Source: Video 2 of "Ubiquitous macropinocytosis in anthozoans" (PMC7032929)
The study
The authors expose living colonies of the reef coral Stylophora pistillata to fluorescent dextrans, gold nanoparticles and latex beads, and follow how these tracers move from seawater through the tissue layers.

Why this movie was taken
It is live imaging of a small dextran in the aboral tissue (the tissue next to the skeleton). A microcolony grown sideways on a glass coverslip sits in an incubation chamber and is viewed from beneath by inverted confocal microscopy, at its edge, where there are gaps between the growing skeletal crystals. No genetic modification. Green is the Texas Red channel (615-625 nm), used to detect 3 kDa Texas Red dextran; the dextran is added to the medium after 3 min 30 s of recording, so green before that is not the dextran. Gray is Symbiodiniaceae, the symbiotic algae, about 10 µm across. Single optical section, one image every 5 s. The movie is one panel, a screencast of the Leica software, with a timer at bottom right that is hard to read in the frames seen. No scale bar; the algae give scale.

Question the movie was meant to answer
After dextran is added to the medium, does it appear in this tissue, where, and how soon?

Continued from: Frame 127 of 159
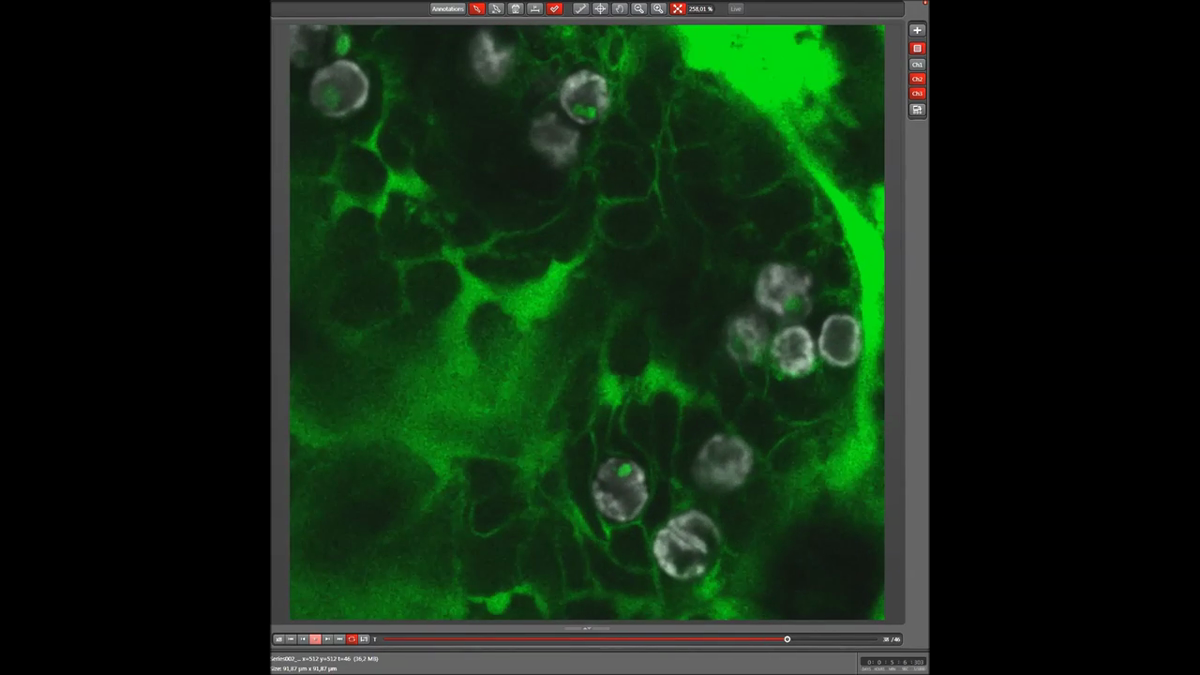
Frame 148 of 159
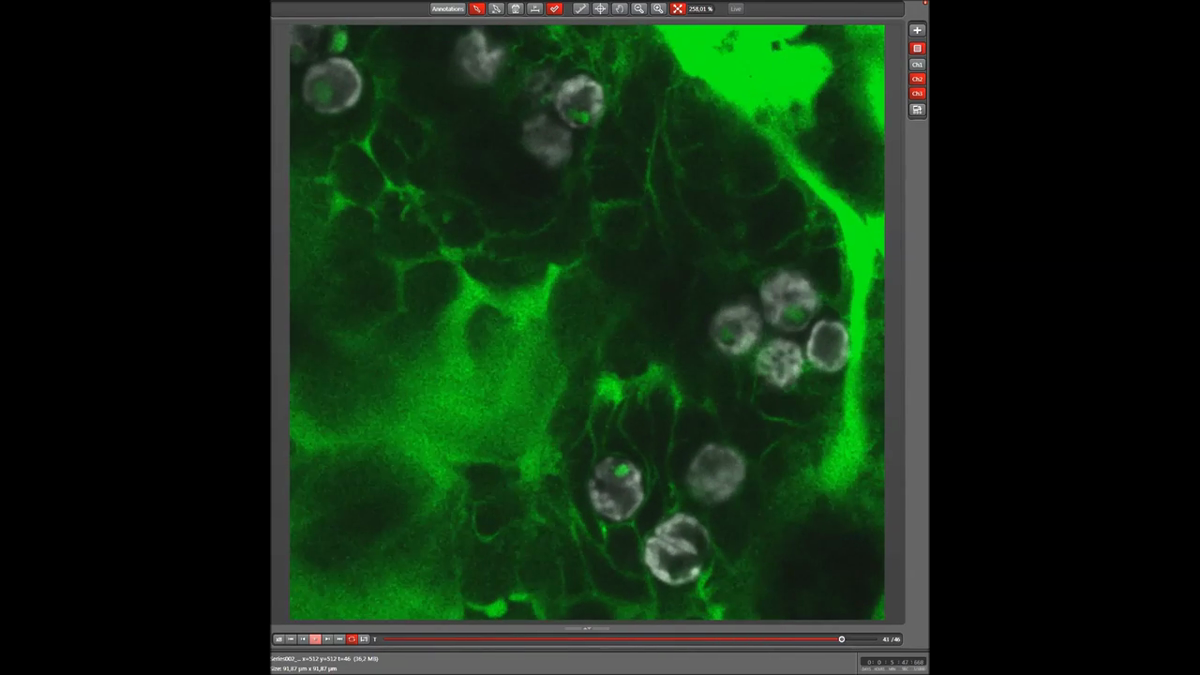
The coral's fluid spaces now behave differently about 2 min 17 s after dextran addition (clock 5 min 47 s). The main lines between cells hold a steady level, but the broad diffuse region in the left half of the tissue brightens by a further 30% or so in 41 s, still without levelling off. It reached half of its final signal about 50 s after the lines did. This slow compartment could be mesoglea or deeper fluid that tracer reaches late, or out-of-focus light from such a space.

Local losses run against that rise. Some outlines of rounded cells in the middle become harder to see, and the star-shaped pool below the far-left alga shrinks to thin strands around small dark profiles. Tissue tilting through focus or cells pressing together would explain this better than tracer leaving.

The channel's near edge moves inward by about 2 µm with the neighbouring algae. Its frilled far wall stays dark in the thickest part, but a second strongly labelled space comes into view beyond that wall at the field edge, so the wall is a strip of tissue with tracer on both sides. Small dark spots persist in the saturated pool, probably cell projections or attached particles displacing labelled fluid.

The trio rearranges as one alga comes into sharper focus and its dull inclusion clears. That inclusion was already faintly visible, so it gives no evidence of uptake. Rounded profiles remain dark without accumulating puncta, still favouring extracellular tracer over endocytosis.

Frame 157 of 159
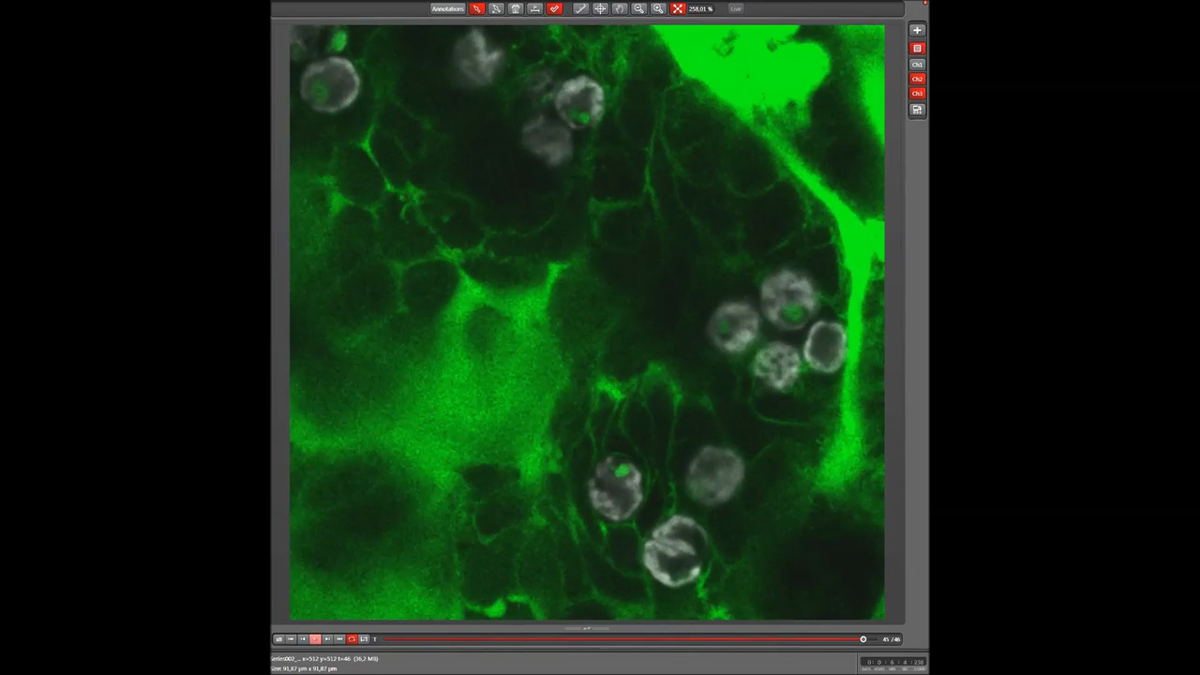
Dextran still rises slightly in the coral's broad diffuse region about 2 min 34 s after addition (clock 6 min 4 s), by nearly 10% in 17 s, while the main lines between cells are steady or slightly dimmer and the channel remains saturated. Tissue movement is now below 1 µm, so lateral motion is unlikely to explain the rise; slow filling or exchange from neighbouring fluid would. Above the lower algae, the small bright pool thins into strands between elongated dark profiles. Cells pressing together or a slight focus change would explain this local loss better than washout.

Inside the channel's wide end, the dark specks alter in outline but stay within about 0.5 µm of their places, moving no more than the adjacent tissue. Freely suspended particles would be expected to drift farther in open, stirred fluid, so they are probably cell projections or particles attached to the wall, and they give no evidence of flow. An edge gap and a coelenteron both remain possible.

Algal inclusions show no clear rise over this interval and no puncta accumulate, so rapid extracellular entry remains the best reading. The section shows dextran between cells near the skeleton, but does not resolve it crossing a junction or reaching the calcifying fluid.

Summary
The coral's aboral tissue holds a connected set of fluid spaces around its cells, and a small dextran enters them in seconds. Before addition (clock 1 min 6 s to about 3 min 30 s) the host tissue slowly deformed, moving its algae by up to about 5 µm, and showed only inclusions, granules, faint haze and a dim mesh, probably autofluorescent. New signal was detectable in the upper-right corner by 3 min 35 s and clear there at 3 min 43 s, then spread across the field, reaching the far-left tissue by about 4 min 8 s. By 4 min 0 s thin lines enclosed dark, rounded profiles and met in tapering pools, as expected if membranes exclude dextran and it spreads between cells. By 5 min 6 s a larger fluid compartment beside the tissue, perhaps coelenteron or an edge gap, had saturated, and the thin lines had nearly levelled off. From then to 6 min 4 s tissue movement reshaped the network, but a broad diffuse region went on filling, brightening by about 40%. Cell profiles stayed dark. One algal inclusion brightened, but only to its level before tracer, so focus explains it. The absence of accumulating puncta favours passage between cells over endocytosis on this timescale, but two and a half minutes is too short to exclude slower vesicular uptake.

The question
Yes, dextran appears in this tissue. It is detectable about 5 s after addition at one corner, more widespread by about 13 s (frame 82) and clear by about 30 s (frame 91), in lines between cells and the pools where they meet. By about 95 s it also fills a bright channel beside the tissue (frame 127), and the pattern persists to the end (frame 157). Frames 1 and 62 give the baseline. The movie answers whether and how soon clearly, to within its 8 s image spacing, but where only partly. The section cuts through algae, and in similar preparations algae lie in endoderm, viewed deeper than the calicoblastic layer (PMC3103511), so much of the network may be gastrodermal. One unlabelled section cannot show a junction being crossed or distinguish calcifying fluid from other spaces. In coral primary polyps, a 10 kDa membrane-impermeant dye took minutes to reach the calcifying fluid (PMC5241827), so fast labelling here need not mean arrival there.

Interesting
First, the broad region that fills slowly partly coincides with haze present before dextran (frames 1, 62, 157). Its half-rise comes about 50 s after that of the thin lines. It may be mesoglea, or deeper fluid seen out of focus. I am fairly sure of the lag but unsure of the identity; spectral imaging, z-stacks, and collagen and calcein labelling would test it.

Second, the host tissue deforms throughout, which could stir the fluid and speed tracer delivery. The endoderm lining the coelenteron of this species is ciliated (PMC7960582), so ciliary flow is also plausible, but the late dark specks barely move and give no evidence of it. Faster imaging with beads, and relaxing the muscle or blocking cilia, would test this.

Third, a bright line crosses the lowest alga from frame 62 to frame 157. It could be a division plane or simply adjoining chloroplast lobes. I am confident the line persists but not that the alga is dividing; cell-wall and DNA staining with longer imaging would decide.

